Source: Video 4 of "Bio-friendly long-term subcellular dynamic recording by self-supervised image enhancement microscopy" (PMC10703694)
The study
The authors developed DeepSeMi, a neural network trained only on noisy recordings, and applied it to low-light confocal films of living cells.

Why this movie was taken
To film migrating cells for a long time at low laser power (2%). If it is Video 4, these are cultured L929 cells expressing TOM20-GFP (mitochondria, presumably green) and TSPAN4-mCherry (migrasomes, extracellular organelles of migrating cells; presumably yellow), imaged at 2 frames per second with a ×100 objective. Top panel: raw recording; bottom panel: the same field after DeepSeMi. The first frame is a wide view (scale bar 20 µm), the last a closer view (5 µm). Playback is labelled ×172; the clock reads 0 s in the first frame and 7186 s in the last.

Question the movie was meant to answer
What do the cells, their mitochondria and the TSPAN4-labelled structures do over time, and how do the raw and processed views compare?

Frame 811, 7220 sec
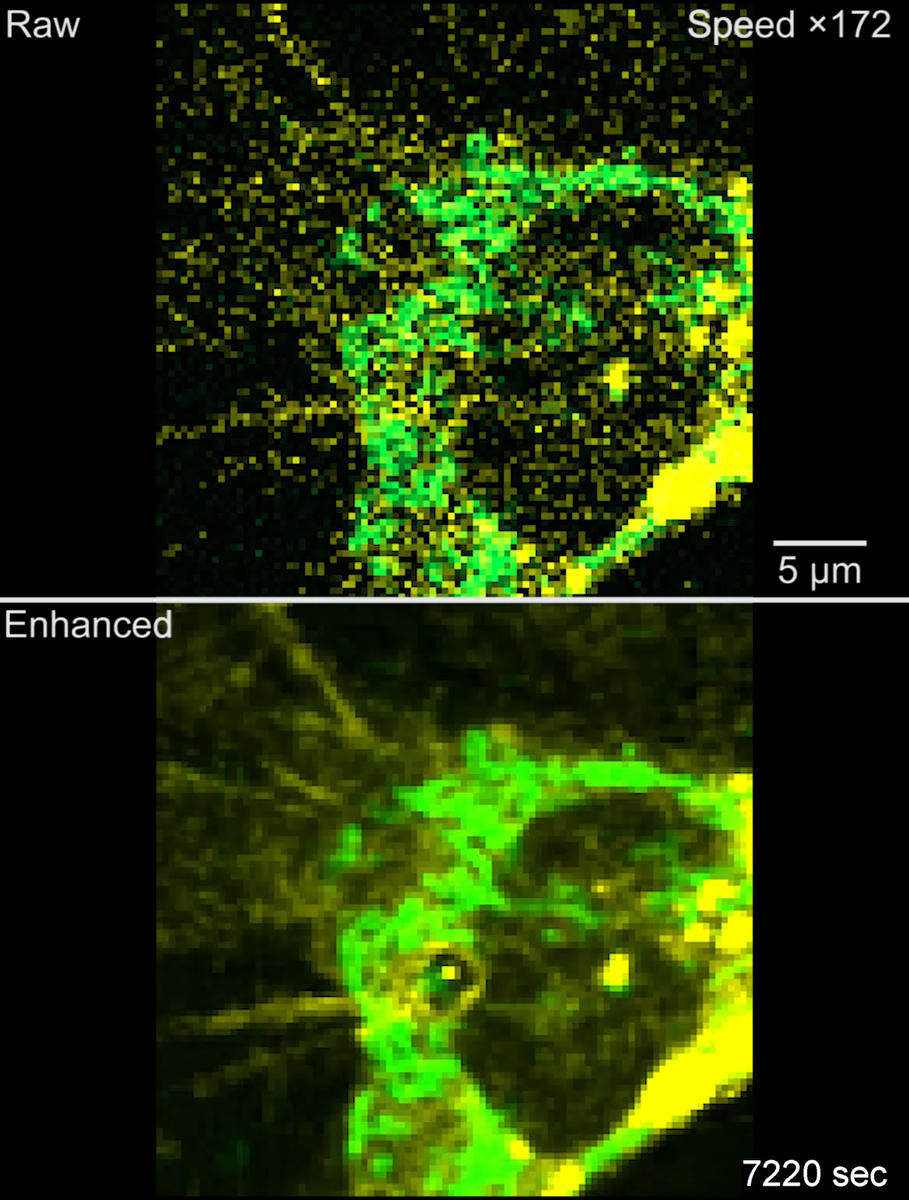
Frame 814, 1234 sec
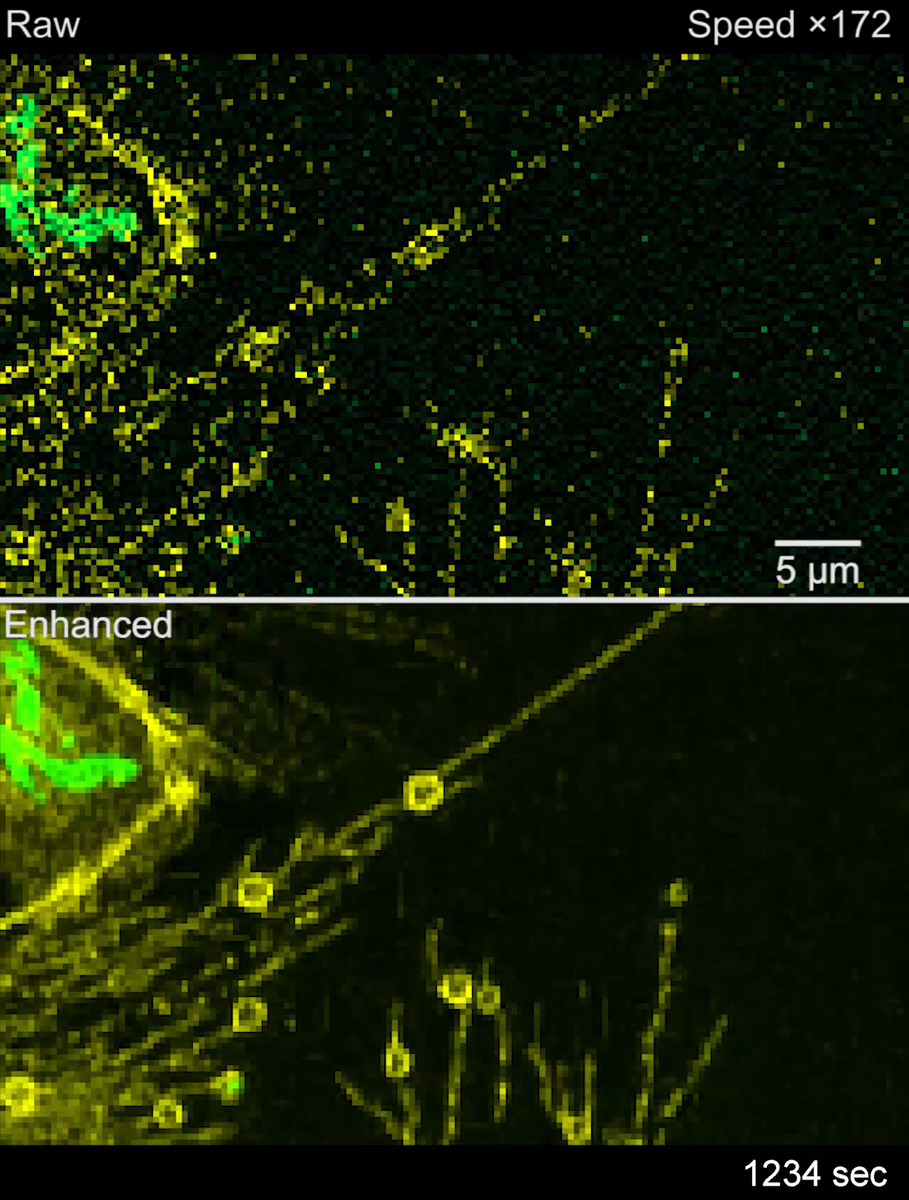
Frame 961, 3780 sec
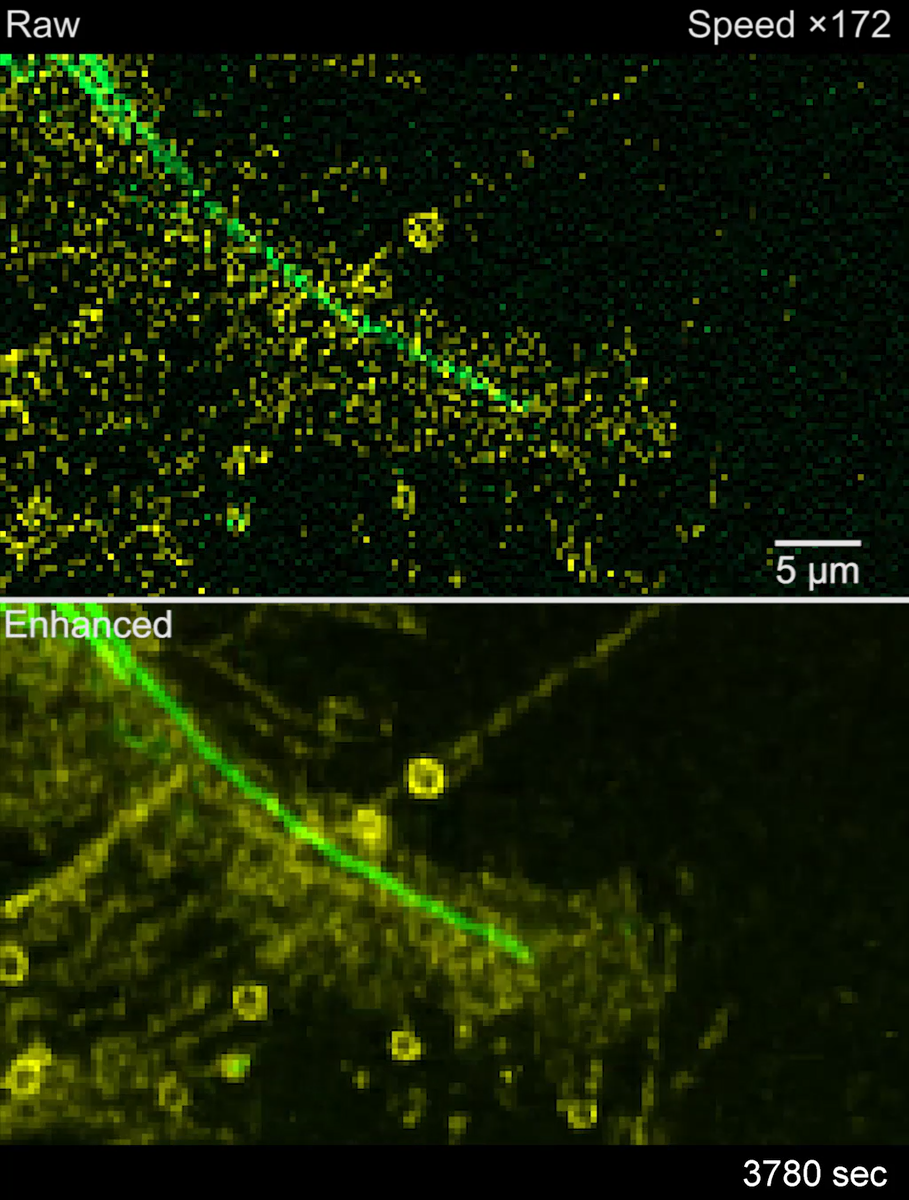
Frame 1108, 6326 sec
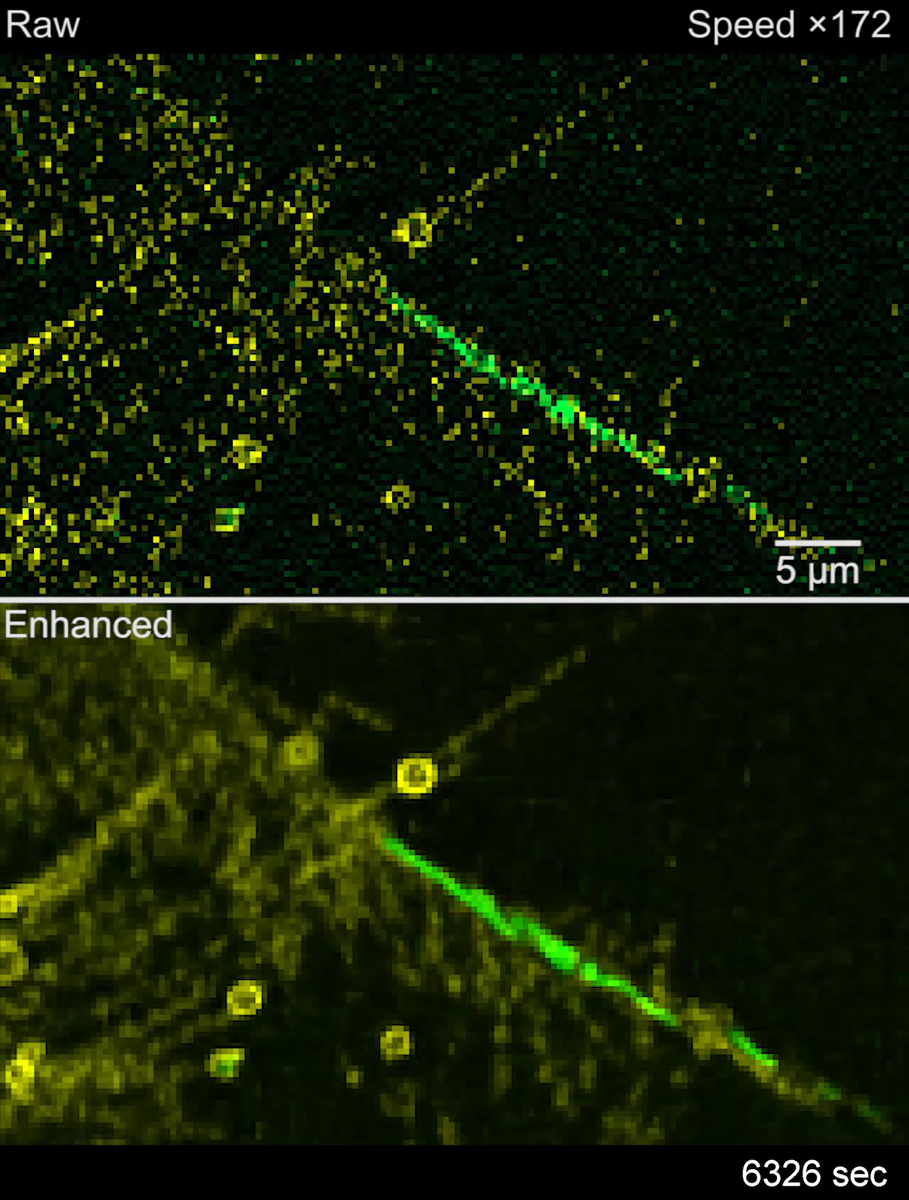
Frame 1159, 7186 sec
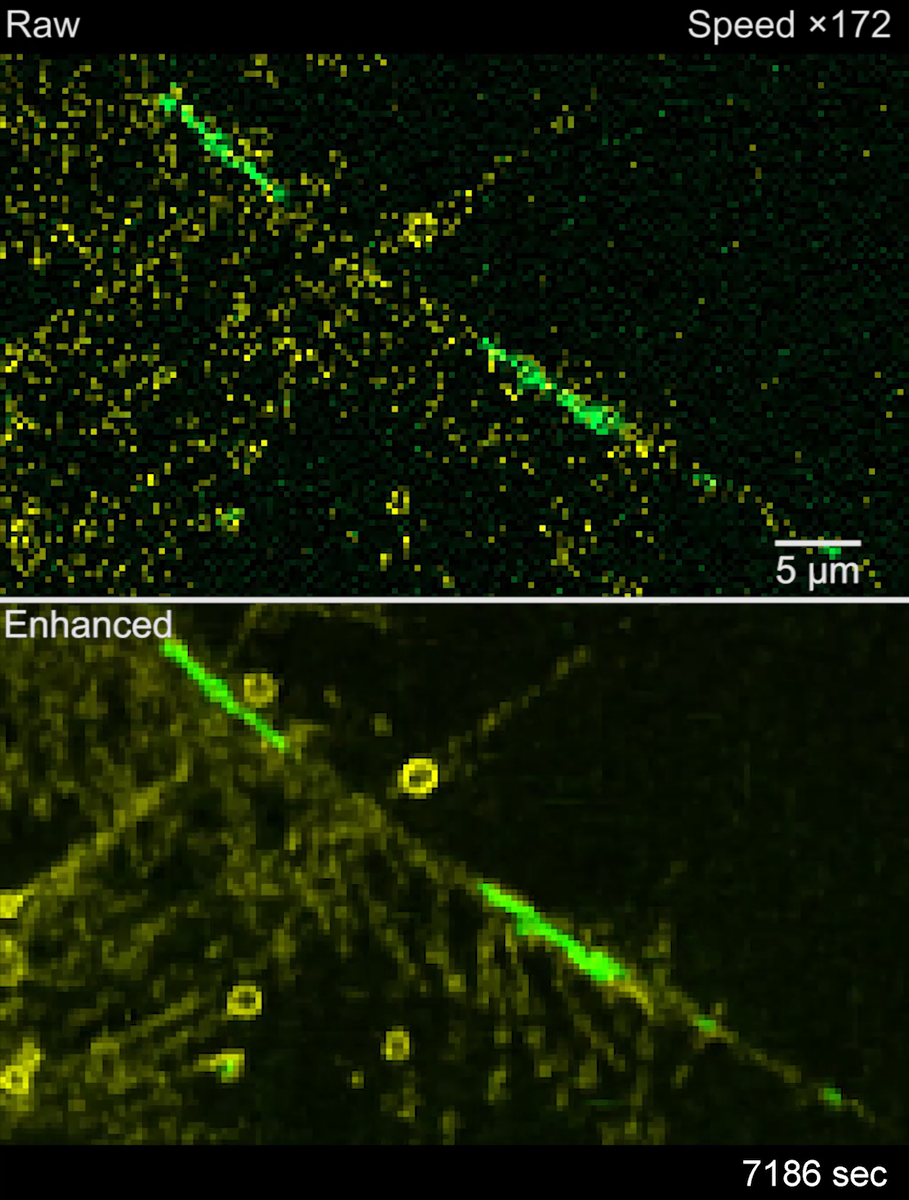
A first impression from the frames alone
One migrasome carries a TOM20 spot for two hours while neighbouring migrasomes carry none. Frames: a TOM20 spot sits in one small TSPAN4-positive migrasome throughout the 99-minute close-up, in raw and denoised views. Earlier wide-view inspection placed it there from 0 s. The process beside it sends mitochondria past and withdraws them without changing it. Established: stressed L929 cells can export damaged mitochondria in migrasomes (mitocytosis). Inference: this is outer-membrane cargo loaded before filming that neither disperses nor visibly degrades in two hours. Its presence in only one migrasome suggests selective or rare loading.

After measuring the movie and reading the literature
A discarded migrasome keeps a mitochondrial-marker spot
One small membrane bubble left behind by a moving mouse cell keeps a speck of mitochondrial marker for a two-hour film, slowly dimming, while nearly all of about a hundred neighbours show none, which fits the known discarding of mitochondria in migrasomes that the same paper already shows lasting for hours.

Migrating L929 cells leave retraction fibres that swell into migrasomes, and some migrasomes carry mitochondria out of the cell (mitocytosis). The first reader saw one migrasome with a TOM20 spot for two hours and none in its neighbours.

What could not be tested comes first. There is no z-stack, matrix marker, potential dye or electron microscopy, so enclosure, mitochondrial identity and damage are inferred. Loading happened before filming. Selectivity has no test. The one attachment test available, co-motion after removing drift, was inconclusive: one of four correlations reached p<0.05, and the strong raw correlation reported earlier came mainly from drift.

What is seen is solid but narrow, one migrasome in one recording. In the raw panel, with the yellow TSPAN4 colour subtracted, it reads 27, while seven neighbours, five of them brighter in TSPAN4, read about 10, the same as empty background. It is therefore neither bleed-through nor a denoiser invention. The wide view shows it from the first frames to the end. It stays over the TSPAN4 body but shifts by about 0.6 um relative to it, mostly in the first third.

Two parts of the first reading need narrowing. The signal is not constant: the close-up shows no significant trend, but the wide view shows a significant 19-28% fall, against about 15% for TSPAN4 on the same body and 9% for TOM20 in an abandoned tail. Bleaching, focus and real loss cannot be separated. Nor was it the only one: away from the tail, 2 of 96, 1 of 78 and 2 of 70 puncta are positive early, midway and late, one of the late ones being the living process. A second, dim ring at (323,590) loses its signal by about 2900 s, before it collapses. That contrast is the only mildly new point, and it is one faint object whose red signal also falls.

The best explanation is a mitochondrial fragment on or in a migrasome, about 82%, and enclosed, about 65%. Rarity fits chance capture as well as selective loading.

The paper already describes this. It states that expelled mitochondria were kept inside a migrasome, and Fig. 4d,e follows one to 723 min. The 12 h film (MOESM7) shows it again, with 1-3 of 110-159 puncta positive; the other movie opened has no green channel to test. The text cites Supplementary Fig. 41d and Video 6 for expelled mitochondria; that figure was not supplied. Reviews describe selective loading of damaged mitochondria in L929 cells. What remains new is a further small example with an intensity trace and a rough cargo fraction, so interest is low.

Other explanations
1. TSPAN4 bleed-through or display scaling, <2%: five brighter neighbours are at background; a small TSPAN4-proportional excess exists in the wide view (r 0.19-0.44; control rings 3-5 against target 9-14.5).
2. Denoiser artefact, <1%: measured in the raw panel.
3. Green autofluorescent debris on or beside the body, about 9%: stays overlapping for 2 h, but drift-corrected co-motion does not prove attachment and there is no spectral control.
4. Mitochondrial fragment touching or at another z rather than inside: about 17%, contained in the 82% above; the relative shift leaves this open.
5. TOM20-GFP on non-mitochondrial membrane, about 6%: untestable without a matrix marker.

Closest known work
Nearest: PMC10703694 (source, opened): same cell line and labels, TOM20 kept in a migrasome to 723 min, followed from expulsion. Left as new here: only another, smaller example, a cargo fraction and a raw intensity trace.
PMC9023195 (review, opened): summarises Jiao et al. 2021 (original not opened): damaged mitochondria sent into L929 migrasomes through KIF5B, Myo19, Drp1; the passages read give no 2 h trace.
PMC11473597 (review, opened): mitochondria as L929 migrasome cargo, selective mitocytosis.
PMC12226421 (opened): mitochondria-carrying migrasomes in HUVECs under AGEs; other cells.
PMC11216834 (opened): ultrasound-promoted mitocytosis; other question.
PMC11103717 (opened): protocols, cites mitocytosis.

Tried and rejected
Bleed-through: rejected for the target. Co-motion as proof of attachment: withdrawn after drift subtraction. Unchanging intensity: narrowed after the wide-view trend test. 'Only one': rejected early in the film. Census is automated and threshold-based, so the fraction is approximate. The close-up clock restarts at 1234 s, so it is not an independent replicate. First maps failed for memory and were redone. Four searches found no quantified fate of mitochondria in migrasomes, which is not proof of absence.

